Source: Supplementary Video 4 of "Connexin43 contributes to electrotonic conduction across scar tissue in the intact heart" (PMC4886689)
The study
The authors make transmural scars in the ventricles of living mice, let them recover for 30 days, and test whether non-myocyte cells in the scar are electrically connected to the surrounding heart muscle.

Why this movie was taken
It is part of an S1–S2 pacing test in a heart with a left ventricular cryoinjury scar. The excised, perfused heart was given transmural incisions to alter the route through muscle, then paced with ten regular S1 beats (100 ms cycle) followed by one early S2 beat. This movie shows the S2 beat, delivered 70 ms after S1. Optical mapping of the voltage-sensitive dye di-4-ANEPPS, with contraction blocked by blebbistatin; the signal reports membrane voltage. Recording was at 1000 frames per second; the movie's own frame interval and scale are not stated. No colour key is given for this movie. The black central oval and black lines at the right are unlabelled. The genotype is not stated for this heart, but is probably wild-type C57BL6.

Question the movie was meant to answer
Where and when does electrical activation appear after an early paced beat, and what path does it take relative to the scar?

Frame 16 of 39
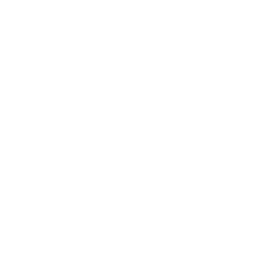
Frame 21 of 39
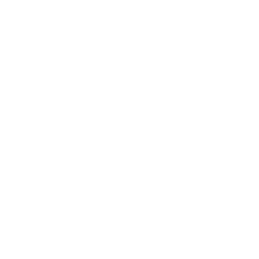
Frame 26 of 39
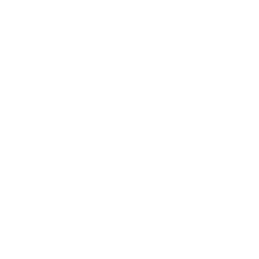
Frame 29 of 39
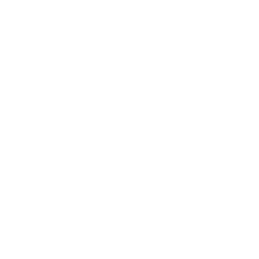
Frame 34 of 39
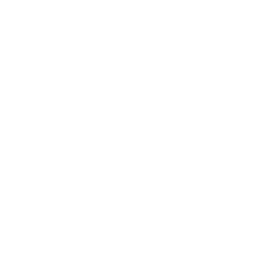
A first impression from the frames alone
A separate second wave source on the far side of the scar region. Seen: a faint rim at the upper far edge becomes a fully bright rounded focus that expands outward, with darker muscle between it and the front climbing from below until they merge. Established: an isolated focus ahead of the surface front implies a hidden conduction path. Inference: current through coupled scar cells, surviving myocytes within the oval, deeper muscle or Purkinje fibres are all possible. Because the direct upper route appears blocked on this beat, the S2 movie isolates the focus better than a regular beat would.

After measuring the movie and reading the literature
Muscle beyond a heart scar activates separately
After one early paced beat in one mouse heart, muscle on the far side of a scar lit up before the muscle between it and the surface wave climbing from below; the source paper already maps this, and the route the current took is untested.

What feeds the focus has not been tested, in the movie or in the passages I read. The scar is masked, and no scar-uncoupled or endocardially ablated heart is reported in this protocol.

What is seen is clear for one heart. On the single early beat, the front climbing from below starts at frame 24.2 at 210° and 25.5 at 200°; the left mid-edge, at 170-190°, starts last at 26.5-26.8; yet the upper far edge, at 110-140°, starts at 24.6-25.4 (50% times agree). Noise, saturation and repeated frames do not explain it. On the one regular beat of the same heart there is no such local early site, only a 0.6-frame edge lead. The early beat therefore does expose it, as the first reader expected, because the upper route is blocked and excited last.

The source paper already reports this. Figure 6D marks the site, its concentric isochrones and the block. The text gives discrete far-side sites in 5 of 6 hearts studied and S1-S2 pacing in 4, and argues for passive current through scar cells.

Several measurements go against a simple version. The edge-first spread is not unique to the focus: the lower sector does the same. The faint rim is continuous with the top edge up to the inner end of the upper incision. Scaled to its own step, that rim leads, with 25.3 at 100° against 26.2 at 130°; at a fixed higher threshold the order reverses, and the right-hand edge is too noisy to trace further. In sampled frames of the paper's own simulations, a strongly coupled 2 mm scar makes muscle along its whole far side lead, and a weakly coupled scar does not. Here only the upper part leads and the mid-edge is last, in a scar I estimate at about 3 mm. Figure 5B also shows sinus activation of another cryoinjured left ventricle beginning at an upper left scar edge, and a study of normal mice found breakthrough away from the apex in 30% of 10 hearts, so a deep or Purkinje route remains open. In rat infarct scars, surviving myocyte layers were the favoured source of signals.

In favour of scar current, pacing from inside the scar captured muscle in 5 of 5 hearts.

I put scar current straight across at 35%, a strip along the top edge at 30%, a deep route at 25%, and other at 10%. The observation stands and is already published; only the top-edge timing goes beyond the paper, in one beat, and it is unsettled.

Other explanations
1. Strip along the top scar edge (surviving or low-amplitude muscle, or scar edge) leaking past the incision end, about 30%. For: order in the scaled test 90-100° then 110, 130, 150°; a lead of 0.9 frame is not expected of light scattered from the focus; earlier depolarisation at 40-50° (23.4-23.7). Against: the absolute +60 grey threshold runs the other way (25.5 at 110°, 27.3 at 70°); 60-80° (25.6-26.2) is no earlier than 90-100°, so no unbroken right-to-left order; the right edge has baseline SD of 20-50 grey levels; apparent speed from 100° to 150° is roughly 1 m/s, above the paper's 0.5-0.6 m/s for right ventricle, so it may be near-simultaneous arrival from inside or below; scaling to a half step is a choice.

2. Deep muscle, septal or Purkinje breakthrough, about 25%. For: Fig. 5B shows the earliest activation in sinus rhythm at the upper left scar edge of another cryoinjured left ventricle; PMC7957598 reports breakthrough away from the apex in 30% of 10 normal hearts. Against: the authors read scar-edge sites in 5 hearts as scar current, and their histology found transmural scars. Not tested.

3. Surface front from below: rejected on this beat; gap later.

4. Noise, saturation, repeated frames or mask: under 2%.

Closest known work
PMC4886689 (opened; source and nearest): same heart, same focus, same S1-S2 comparison and the same scar-current reading. Left as new: only my timing along the top edge, which does not settle the route.
PMC6199960 (passages opened): rat infarct scar signals attributed to surviving myocyte layers; cites the source paper; different injury, no far-side focus test.
PMC5940892 (passages opened): mouse cryoinjury, Cx43 gene transfer gives waves across the scar; no incisions or S2 focus.
PMC7957598 (passages opened): Purkinje-muscle junctions and breakthrough sites in normal mouse left ventricle; no scar.
PMC12062413, PMC10891142 (search openings only): simulations of fibroblast bridging.

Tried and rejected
Front from below as source: rejected.
Repeat on S1: my earlier reading that S1 repeats the focus was too generous; it shows no local minimum.
Outward spread as proof of a focus: withdrawn as stand-alone evidence, since the lower sector also runs edge-first.
Simple scatter from the focus as cause of the top rim: not favoured, because the rim leads; scatter from the masked scar or deep tissue is not excluded.
Early slow foot at the focus as a sign of scar current: none stands out before about frame 24; uninformative in a scaled, noisy display.
Activation map third panel: mask not applied, not used.
Scar signal: masked, not measurable.
Lower arrowhead site: early on the edge but continuous with the lower front in the movie, so not a second isolated focus here.
Videos 1, 2, 6, 7, 9: not opened; legends show current pulses or further simulations.

